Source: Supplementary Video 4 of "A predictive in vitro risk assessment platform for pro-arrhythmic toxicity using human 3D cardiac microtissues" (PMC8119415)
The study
The authors build self-assembled 3D microtissues from human iPSC-derived cardiomyocytes plus 5% human cardiac fibroblasts, and record their action potentials optically to test how drugs and chemicals affect them.

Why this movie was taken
It belongs to the tests with E4031, a blocker of the hERG potassium channel (IKr current). Two microtissues, one per row, are shown, most likely in 2 µM E4031 (the supplement's movie numbering differs from the file order), paced at 0.5 Hz by field stimulation. They are loaded with the voltage-sensitive dye di-4-ANEPPS, imaged at 979 frames/s at about 35 °C. Left: colour-coded optical map of each microtissue; the colour scale is not given. Right: the corresponding voltage trace against time in seconds; the printed axis runs from about 12.9 to 16.5 s. No vertical scale or scale bar is shown; camera pixels are stated as 18.7 µm.

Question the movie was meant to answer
What do the paced action potentials of each microtissue look like in the presence of the drug, and do they differ between beats or between microtissues?

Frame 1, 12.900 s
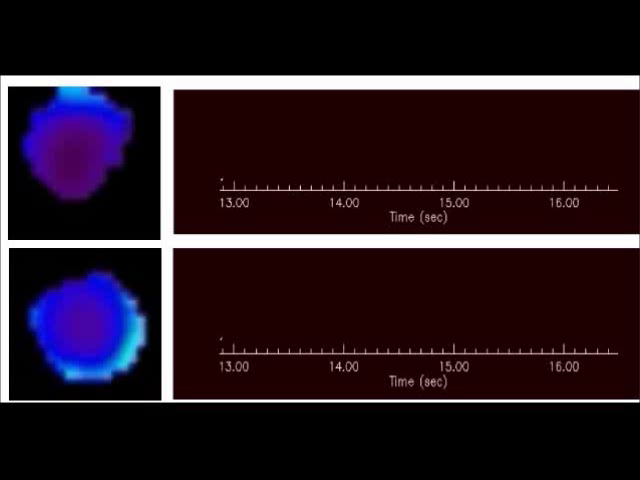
Each row is a ball of human iPSC-derived cardiomyocytes with about 5% cardiac fibroblasts, in which the myocytes couple electrically and normally fire as a unit. A field stimulus every 2 s should bring the myocytes to threshold: sodium channels drive the upstroke, L-type calcium current holds the plateau, and potassium currents, prominently IKr through hERG, bring the membrane back to rest. E4031 blocks hERG, so repolarization should slow and the action potential lengthen. In other cardiac preparations, a plateau held long enough lets calcium channels recover and reopen, producing early afterdepolarizations. Slow pacing favours this, and the 3.6 s window should hold one or two paced beats per tissue.

Both microtissues are probably at or near rest between beats. Di-4-ANEPPS reports membrane voltage, and each trace has only a first point, low in its panel, which fits a polarized membrane but cannot prove it without a scale. Within each tissue the optical signal differs between core and part of the rim. This could be a real voltage difference, but tissue thickness, dye loading or weak edge signal are likelier if the pattern persists, so I would not read it as a spreading wave. No drug effect can be judged yet.

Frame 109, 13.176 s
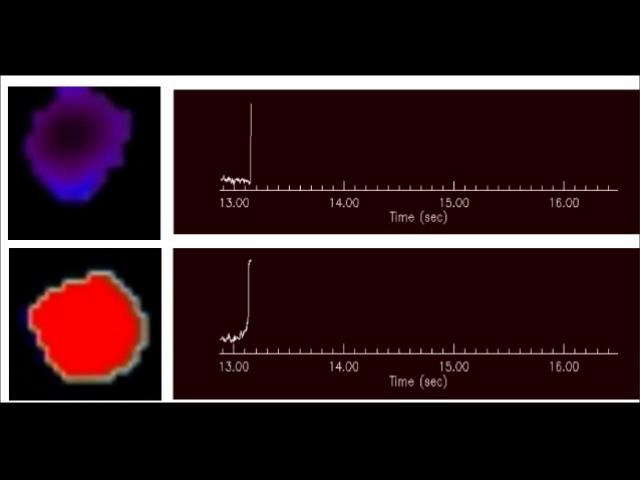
Both microtissues have now fired, but they reach threshold differently. The upper tissue holds a flat baseline and then jumps almost vertically at about 13.15 s, as expected when a field stimulus rapidly recruits sodium channels. Its map still looks at rest because the maps trail the traces by a few tens of milliseconds.

The lower tissue depolarizes slowly from about 13.05 s, its core rising with the trace and reaching about a fifth of the action potential amplitude before a steep upstroke near 13.13 s. That ramp resembles the pacemaker-like drift known in iPSC-cardiomyocytes, where inward currents outweigh a very small IK1 (PMC4315032), so this beat may be spontaneous or only assisted by the pacing. No stimulus marker is shown to decide.

Activation of the lower tissue is briefly graded. About 8 ms before it reads depolarized throughout, one flank and the adjoining edge, which also stood highest during the ramp, are clearly ahead of the base. This fits excitation starting on that flank and crossing well-coupled myocytes in roughly 10 ms, but it rests on one frame. The uniform map that follows is probably the top of the display scale, so it cannot show remaining differences. Repolarization, where hERG block would show, has not begun.

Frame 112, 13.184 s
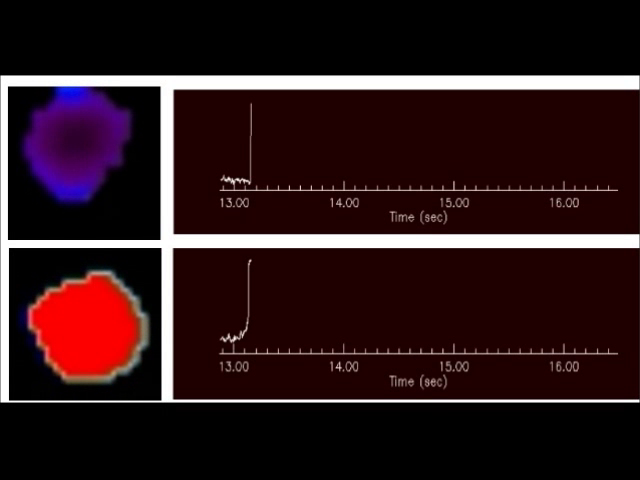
Neither microtissue visibly moves to a new phase over these few milliseconds. The lower tissue stays depolarized throughout, as expected while L-type calcium current takes over from the brief sodium current and holds the membrane up. Its trace has reached a rounded peak, but too little follows to show a plateau, let alone its duration under hERG block.

The upper tissue's map remains at its low, near-resting level, although its trace already contains the upstroke. Its core and rim shift only slightly, no more than the earlier fluctuations, so I would not call this the start of activation or a wave entering from the edge. Neither trace has lengthened while the map changed, so the traces are probably redrawn in steps ahead of the maps. That supports a display offset rather than myocytes failing to respond, and the upper map should soon switch to the depolarized level if this is right.

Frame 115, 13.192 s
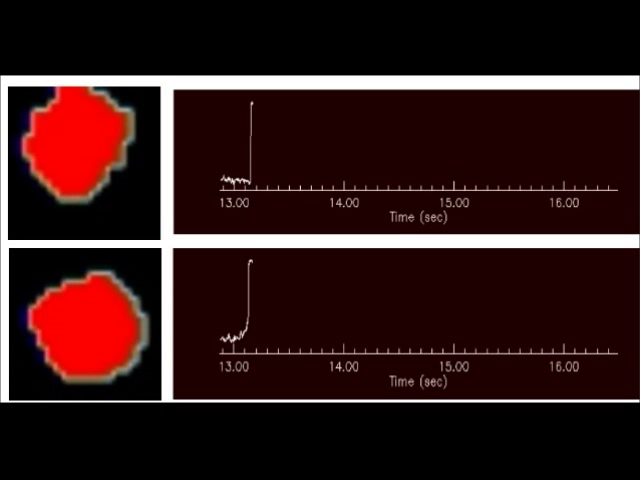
The upper microtissue is now depolarized throughout, having gone from its resting level within at most 8 ms, with no partly activated stage caught between. That abrupt change fits sodium channels opening across well-coupled myocytes. Field stimulation could have excited many cells at once, or a wave could have crossed this small tissue in a few milliseconds, and the sampling cannot separate the two. The intermediate rim is probably weak edge signal rather than late-firing cells, since the already active lower tissue has the same border.

The map now matches the upper trace, which supports the display offset and rules out a failed response. The lower upstroke came first, by about 10 ms in the traces and about 20 ms in the maps, consistent with its slow ramp bringing it to threshold early.

Both tissues now sit at or near their peaks, probably passing from sodium current to L-type calcium current. The short tops of the traces are too brief to show a plateau or any hERG-block effect.

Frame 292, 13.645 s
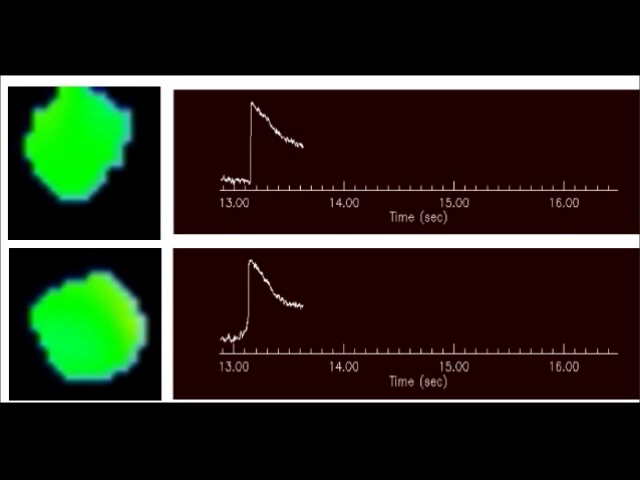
Both microtissues have begun to repolarize but have not finished. Instead of holding a flat plateau at the peak, the membrane falls steadily for about 0.3 s, then slows near 13.42-13.44 s: the lower tissue's fall drops about fourfold to a near-stall, the upper's only about two- to threefold. About half a second after the upstroke, both tissues are still depolarized by roughly 40-45% of their amplitude, the lower nearly flat and the upper still drifting down.

The early fall probably reflects calcium-channel inactivation plus remaining potassium currents. The stall means inward and outward currents nearly balance, as expected if blocked hERG cannot supply its late outward current. In the paper's vehicle recording of another microtissue paced at 0.5 Hz, the membrane is 90% repolarized by about 0.3-0.37 s with no such stall, which fits a drug effect but is not a comparison within the same tissue. In other preparations, calcium channels can reopen at such intermediate voltages, but neither trace has turned upward.

Repolarization is uneven: one flank of the upper tissue falls first, though the difference largely fades, while the flank of the lower tissue that led its upstroke stays more depolarized. These may be regional differences in repolarization, but contraction could also distort the dye signal.

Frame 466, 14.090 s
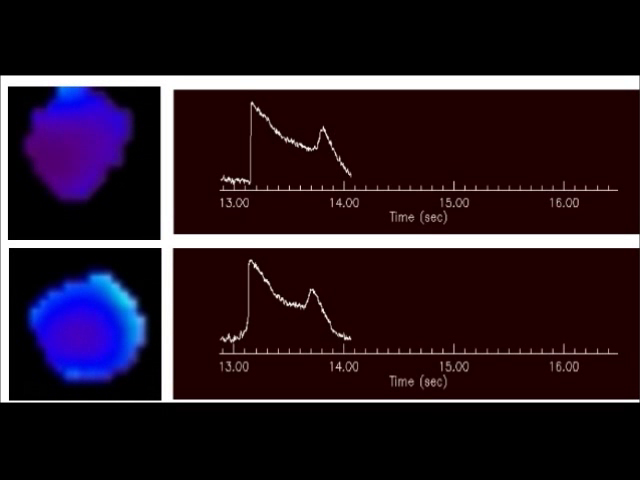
Both microtissues turn upward before finishing repolarization, each producing a single early afterdepolarization. The lower tissue takes off near 13.66 s and peaks near 13.71 s; the upper follows about 0.1 s later. Each starts at roughly 40% of action potential amplitude and climbs to 60-70%. No paced beat is due until about 15.15 s, so the tissues generate these themselves.

The rise takes 50-60 ms, far slower than the first upstroke. That fits L-type calcium channels reopening during the stall while sodium channels remain largely inactivated, with hERG block removing the opposing current. Calcium release from the sarcoplasmic reticulum, driving sodium-calcium exchange, could contribute: in E4031-treated rabbit hearts, blocking that calcium cycling reduced arrhythmia despite longer action potentials (PMC4395163).

In the lower tissue, the base rises from its own stall level first, and the flank that led the upstroke follows about 10-20 ms later, then peaks and repolarizes last. This suggests spread from the base across coupled cells, in a direction opposite to the upstroke, though the delay is only one to three samples and contraction could distort it. The upper tissue rises almost everywhere within about 8 ms. Remaining potassium currents then win: action potentials last about 0.82 s (lower) and 0.90 s (upper) to 90% repolarization, and both are nearly back at rest.

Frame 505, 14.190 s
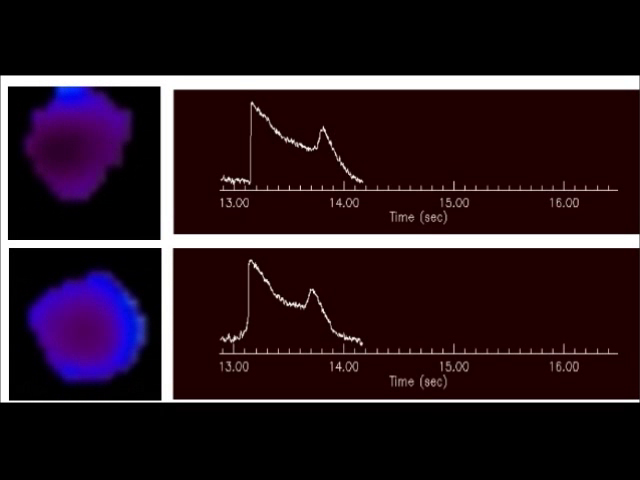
The upper microtissue now finishes repolarizing: its trace flattens near 14.15 s, at or slightly below its pre-beat level, and its core drops to the lowest signal of this interval. Its action potential, including the afterdepolarization, therefore took about 1.0 s to return fully to rest. The fall slows as it nears rest, probably because calcium channels have closed and the remaining potassium currents (slow IKs, weak IK1, any unblocked hERG) are coming into balance with small inward currents.

The lower microtissue is not quite finished either. Its trace creeps down by a last few percent of amplitude and passes below the level it held before its first beat. That could mean its cells were already partly depolarized before that beat, but dye bleaching or baseline drift would look the same. Neither tissue fires a second afterdepolarization. Below the voltages where calcium channels reopen, that loop is probably broken, and sodium channels should be recovering for the stimulus expected near 15.15 s.

The lower rim brightens and dims in different places while its trace changes only slowly, so weak edge signal explains it better than late-repolarizing cells. This weakens my earlier reading of late recovery at the edges.

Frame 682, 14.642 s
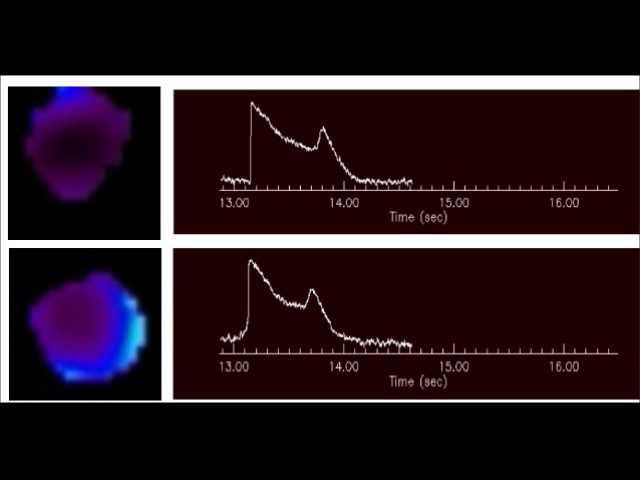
Both microtissues stay in electrical rest, with no second afterdepolarization, no delayed afterdepolarization and no spontaneous beat in the roughly 0.45 s since the upper one finished repolarizing. Their traces run flat within noise, so outward potassium current, probably weak IK1 plus whatever else remains, is holding the membrane despite the presumed hERG block. This suggests that the block matters mainly during the action potential, when IKr would normally help end it. The rest also gives sodium and calcium channels time to recover.

The lower microtissue shows no new pacemaker-like ramp yet. Its trace has settled slightly below its level before the first beat, which could mean that its cells were already drifting upward then, but dye bleaching or baseline drift would look the same.

One flank of the lower tissue keeps a higher, flickering signal, and at times the whole tissue brightens briefly. The flat trace makes noise and weak edge signal likelier than local depolarization.

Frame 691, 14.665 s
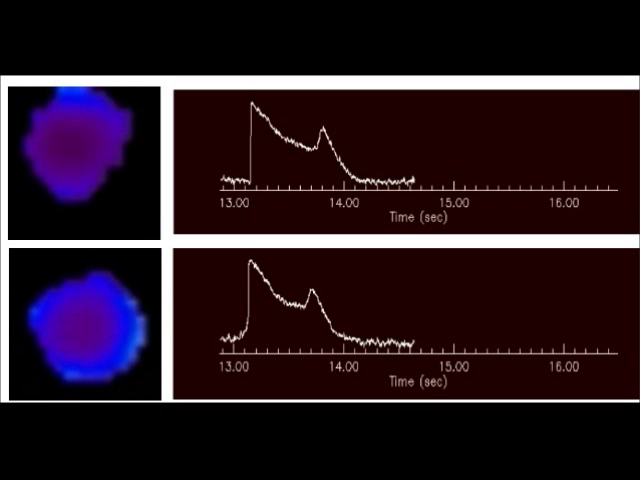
Both microtissues remain at electrical rest, and nothing here amounts to a new phase. Over about 20 ms the dye signal rises slightly in both, mostly in the upper tissue, while each trace moves only within its resting noise. A real depolarization toward threshold, like the lower tissue's ramp before its first beat, should lift the trace clear of that noise and continue.

The two tissues brighten together only roughly: the lower peaks slightly before the upper. Since both came to rest their flicker has been only weakly related, so independent recording noise is likelier than a shared change in light, and neither suggests that both sets of myocytes are drifting upward. The lower tissue's bright flank meanwhile dims as its opposite edge brightens, again favouring weak edge signal over a local pacemaker site. The remaining potassium currents are probably still holding the membrane, with the next stimulus expected about half a second away.

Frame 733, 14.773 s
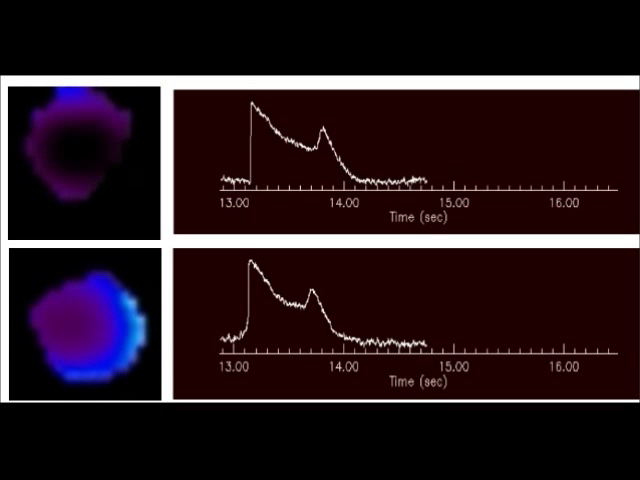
Both microtissues remain in diastole, with no afterdepolarization, spontaneous beat or drift toward threshold. The upper tissue's core dims in several brief dips separated by recoveries, the last within about 8 ms, while its trace stays within resting noise, if anything slightly high. This argues against real hyperpolarization, which should lower the trace with the map. iPSC-cardiomyocytes have very little IK1 and rest relatively depolarized (PMC4315032), so hyperpolarization would be possible in principle, but nothing here shows a sudden outward current.

The lower tissue does not dim with it, which again favours independent noise in each recording. The lower tissue's bright flank holds for most of the interval without spreading into the core. Weak edge signal still explains it best, since a local depolarization should pass to coupled neighbours.

The lower trace shows no pre-beat ramp so far, though that ramp began only about 0.1 s before the first upstroke.

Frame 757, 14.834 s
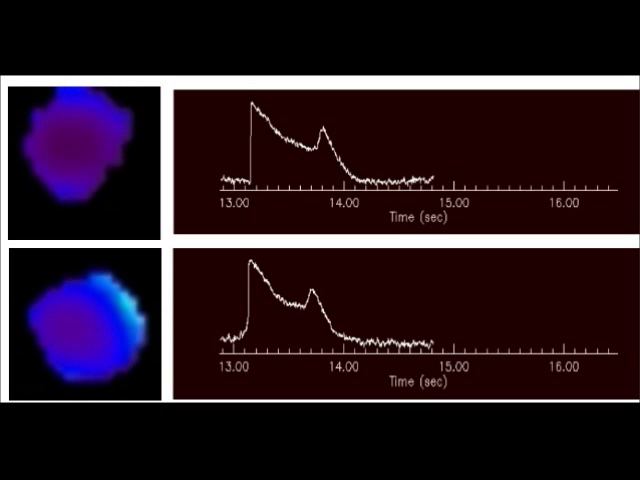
Both microtissues remain in diastole, with no upstroke or afterdepolarization. The upper tissue's core dims briefly, then recovers over about 50 ms to a slightly higher resting signal. This reversal supports my earlier reading of noise rather than hyperpolarization. Its trace ends slightly high, so a slight diastolic depolarization is possible, but the change is still about the size of the resting noise.

The lower tissue's core dims and then brightens again within about 20 ms, and its high-signal flank extends along the edge. Its trace only wobbles within noise at its end, with none of the sustained climb that preceded its first beat, so I would not call this a pacemaker ramp or a spreading wave. If inward current were beginning to outweigh the remaining potassium current, both core and trace should keep rising over the next tens of milliseconds. The next stimulus is expected in about 0.3 s, so an earlier upstroke would point to spontaneous firing.

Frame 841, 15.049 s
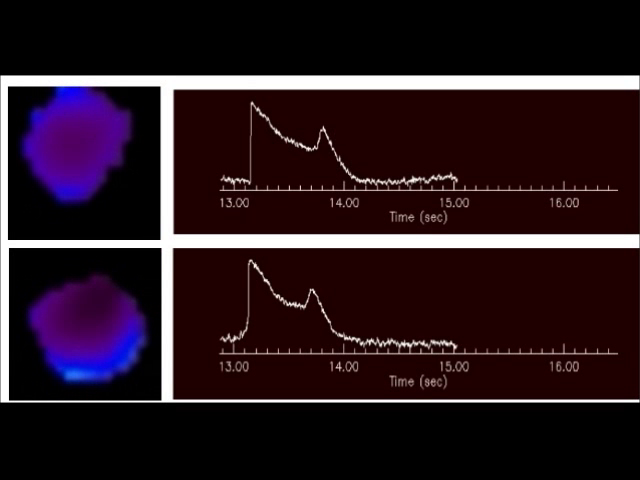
Both microtissues remain in diastole and neither has fired. The upper one drifts slightly upward and then gives most of it back. Its trace creeps up from about 14.7 s to a few percent of action potential amplitude above its level before the first beat, then near 14.99 s drops back to about that level. Inward current, perhaps through pacemaker or sodium-calcium exchange pathways, could briefly have outweighed the remaining potassium current, but a pacemaker ramp should keep climbing toward threshold rather than reverse. Baseline drift is the likelier reading, and the core flickers rather than climbing steadily.

The lower tissue shows no such drift: its trace stays flat and ends with a small dip. Its long-bright flank fades and part of it becomes the dimmest region, which argues further against a local pacemaker site. Its first ramp began near 13.05 s, so a ramp repeating every 2 s would be due about now; none is visible yet. The next stimulus is expected in roughly 0.1 s.

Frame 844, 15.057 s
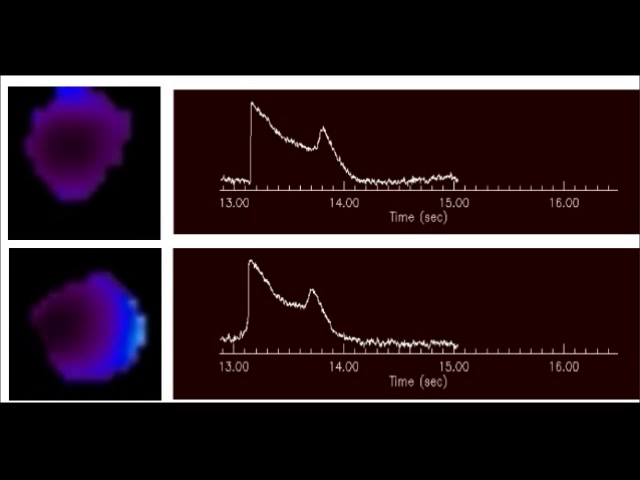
Both microtissues are still in diastole, and neither shows a convincing step toward its next beat over these few milliseconds. The upper tissue dims through its core and most of its rim, opposite to what a drift toward threshold would do. This gives no support to the slow diastolic depolarization I raised last time, although one dip within the usual flicker cannot exclude it.

In the lower tissue, signal rises along one flank while the core's opposite side and the previously brighter base dim. A local pacemaker site could brighten a flank first, but its current should lift coupled neighbours rather than leave them lower, so shifting weak edge signal remains likelier. Neither trace has lengthened, so they cannot test this yet. A real early ramp would keep the flank high, recruit the core and lift the lower trace over the next tens of milliseconds, before the stimulus expected near 15.15 s.

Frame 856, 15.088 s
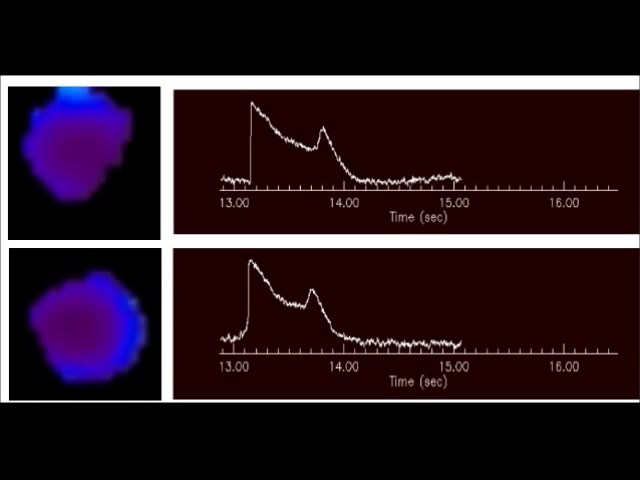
Both microtissues are still in diastole, and neither shows a ramp toward its next beat. The lower tissue's core rises only slightly, about as much as its usual flicker, and its brightest flank does not stay up, so it fails the test I set for an early ramp. Its trace climbs out of a small dip and returns to its usual resting level without going higher. About 0.1 s before its first upstroke this tissue was already starting to depolarize, so the inward current that drove that ramp is either absent now or still balanced by the remaining potassium current.

The upper tissue's core stays dim and then brightens late, along with one pole, while its trace stays flat. That again looks like flicker, as expected in a tissue that showed no ramp before its first beat. A sustained climb in the lower trace before the stimulus near 15.15 s would still be needed to support pacemaker-like drift.

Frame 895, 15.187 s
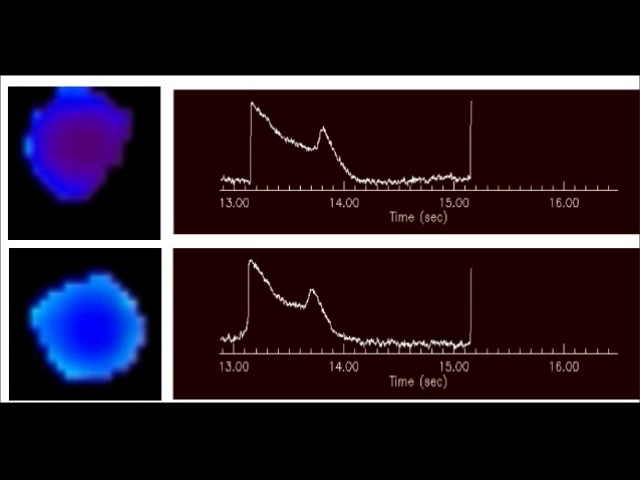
Both microtissues fire their second beat, and this time they fire almost together. The upper one's upstroke near 15.15 s comes 2.0 s after its first, matching the 0.5 Hz pacing, so the stimulus very probably captured both. Each trace jumps almost vertically, as expected when rested sodium channels open en masse. The upper one regains its first peak height and the lower one about 90%, possibly still rising, so sodium channels had largely recovered after the afterdepolarizations.

The lower tissue now fires from a flat baseline, without the slow ramp of its first beat. Its interval from that beat is about 20 ms longer than the upper's, as expected if its first beat had run ahead of the stimulus. That beat was therefore probably spontaneous, or helped over threshold by a local depolarization.

Its map rises on all sides within about 15 ms, apparently caught partway up, and without the lead by one flank that preceded its first upstroke. This fits field stimulation reaching the whole tissue at once, although the step to full depolarization is too fast to follow. The upper map remains near rest despite its trace, again fitting display offset.

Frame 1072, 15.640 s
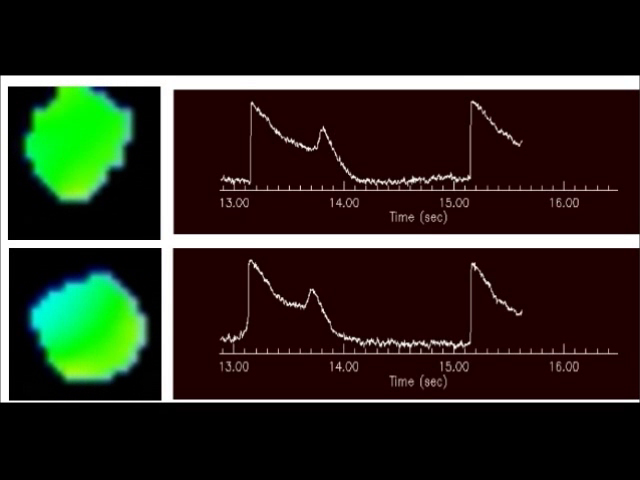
Both microtissues repolarize from the second beat as they did from the first, falling steadily and then slowing near 15.4 s, with no early afterdepolarization established so far. The lower trace has flattened at about 37% of amplitude, below its first stall, while the upper is still falling through about 44%. The lower upstroke did reach its full first-beat amplitude. Calcium-channel inactivation plus remaining potassium currents probably again drive the early fall, with the late slowing fitting the absent IKr.

Each trace ends with a small upturn near 15.62 s, only about 3-5% of amplitude. It comes at nearly the same moment in two tissues whose first afterdepolarizations were 0.1 s apart, so a shared disturbance of the recording is as likely as a depolarization.

Repolarization is uneven in both. In the lower tissue one flank falls first and furthest, while the opposite flank and base stay more depolarized and the base brightens last. Those later cells remain nearest the voltages where calcium channels can reopen, so they are candidates for any new afterdepolarization, though contraction could mimic the pattern. The upper tissue's gradient largely fades, with no clear local rise.

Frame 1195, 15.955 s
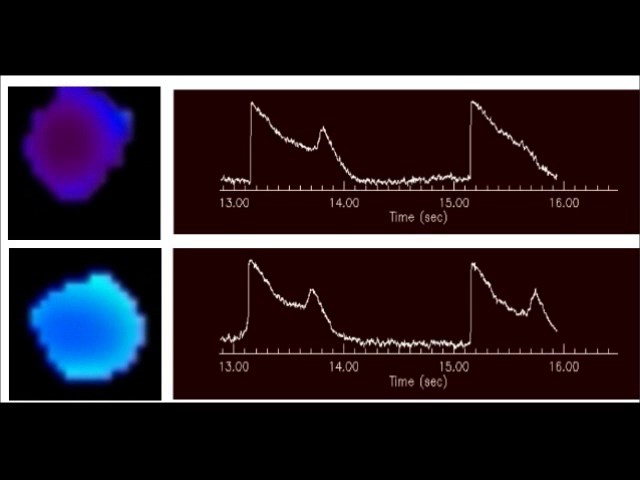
The two microtissues now diverge. The lower one fires a second early afterdepolarization, while the upper one repolarizes without one. The lower trace takes off near 15.68 s from about 35% of amplitude and peaks near 15.74 s at about two thirds, almost the same delay of 0.52 s after its upstroke as on the first beat. Its late-repolarizing base rises first and the opposite flank follows about 30-45 ms later, so the more depolarized side reverses during the event. The order is the same as in its first afterdepolarization but slower, which favours a preferred trigger region where calcium channels reopen and current then spreads through coupled cells. Contraction that repeats with each beat could still mimic this.

The upper tissue shows at most a small shoulder, near its earlier stall level, before falling to near rest by about 15.94 s, its action potential shortened from roughly 1.0 to 0.8 s. The shoulder appears in all its regions together and coincides with a small wobble in the lower trace, so it could be an aborted afterdepolarization or a recording disturbance. Probably its net outward current stayed just large enough to carry the membrane past the reactivation range. Near that balance, slight beat-to-beat differences in calcium handling or potassium current could decide the outcome.

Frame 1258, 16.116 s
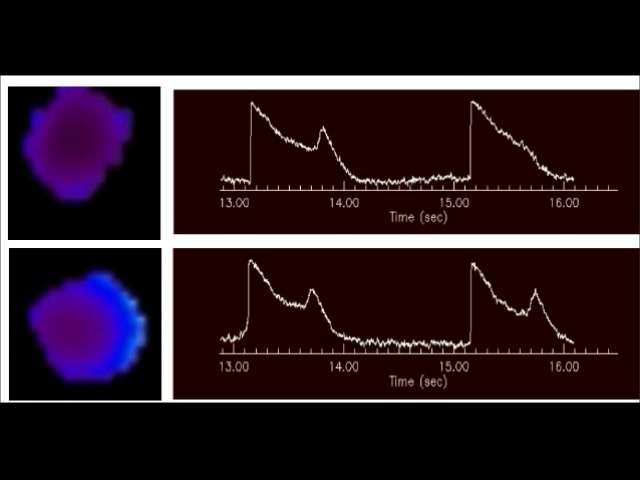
The lower microtissue now completes its repolarization after the second early afterdepolarization: its trace falls steeply, then slows and meets the resting level near 16.1 s. This return follows nearly the same course as after its first beat, with about 0.82 s to 90% repolarization both times. The reopened calcium channels have probably inactivated or closed again, letting the remaining potassium currents, such as IKs and IK1, carry the membrane below the range where another afterdepolarization could start. In a human ventricular cell model, slow IKs activation ends such events (PMC6965073).

Its core drops first, while one flank stays higher. Those cells may repolarize later, but the flank's signal falls, rebounds and falls again within about 0.1 s, and it also flickered high in diastole, so weak edge signal probably contributes much of the difference. Residual contraction could too.

The upper tissue, already near rest, stays level. It fires no delayed afterdepolarization; one pole's brief brightening leaves its trace unmoved.

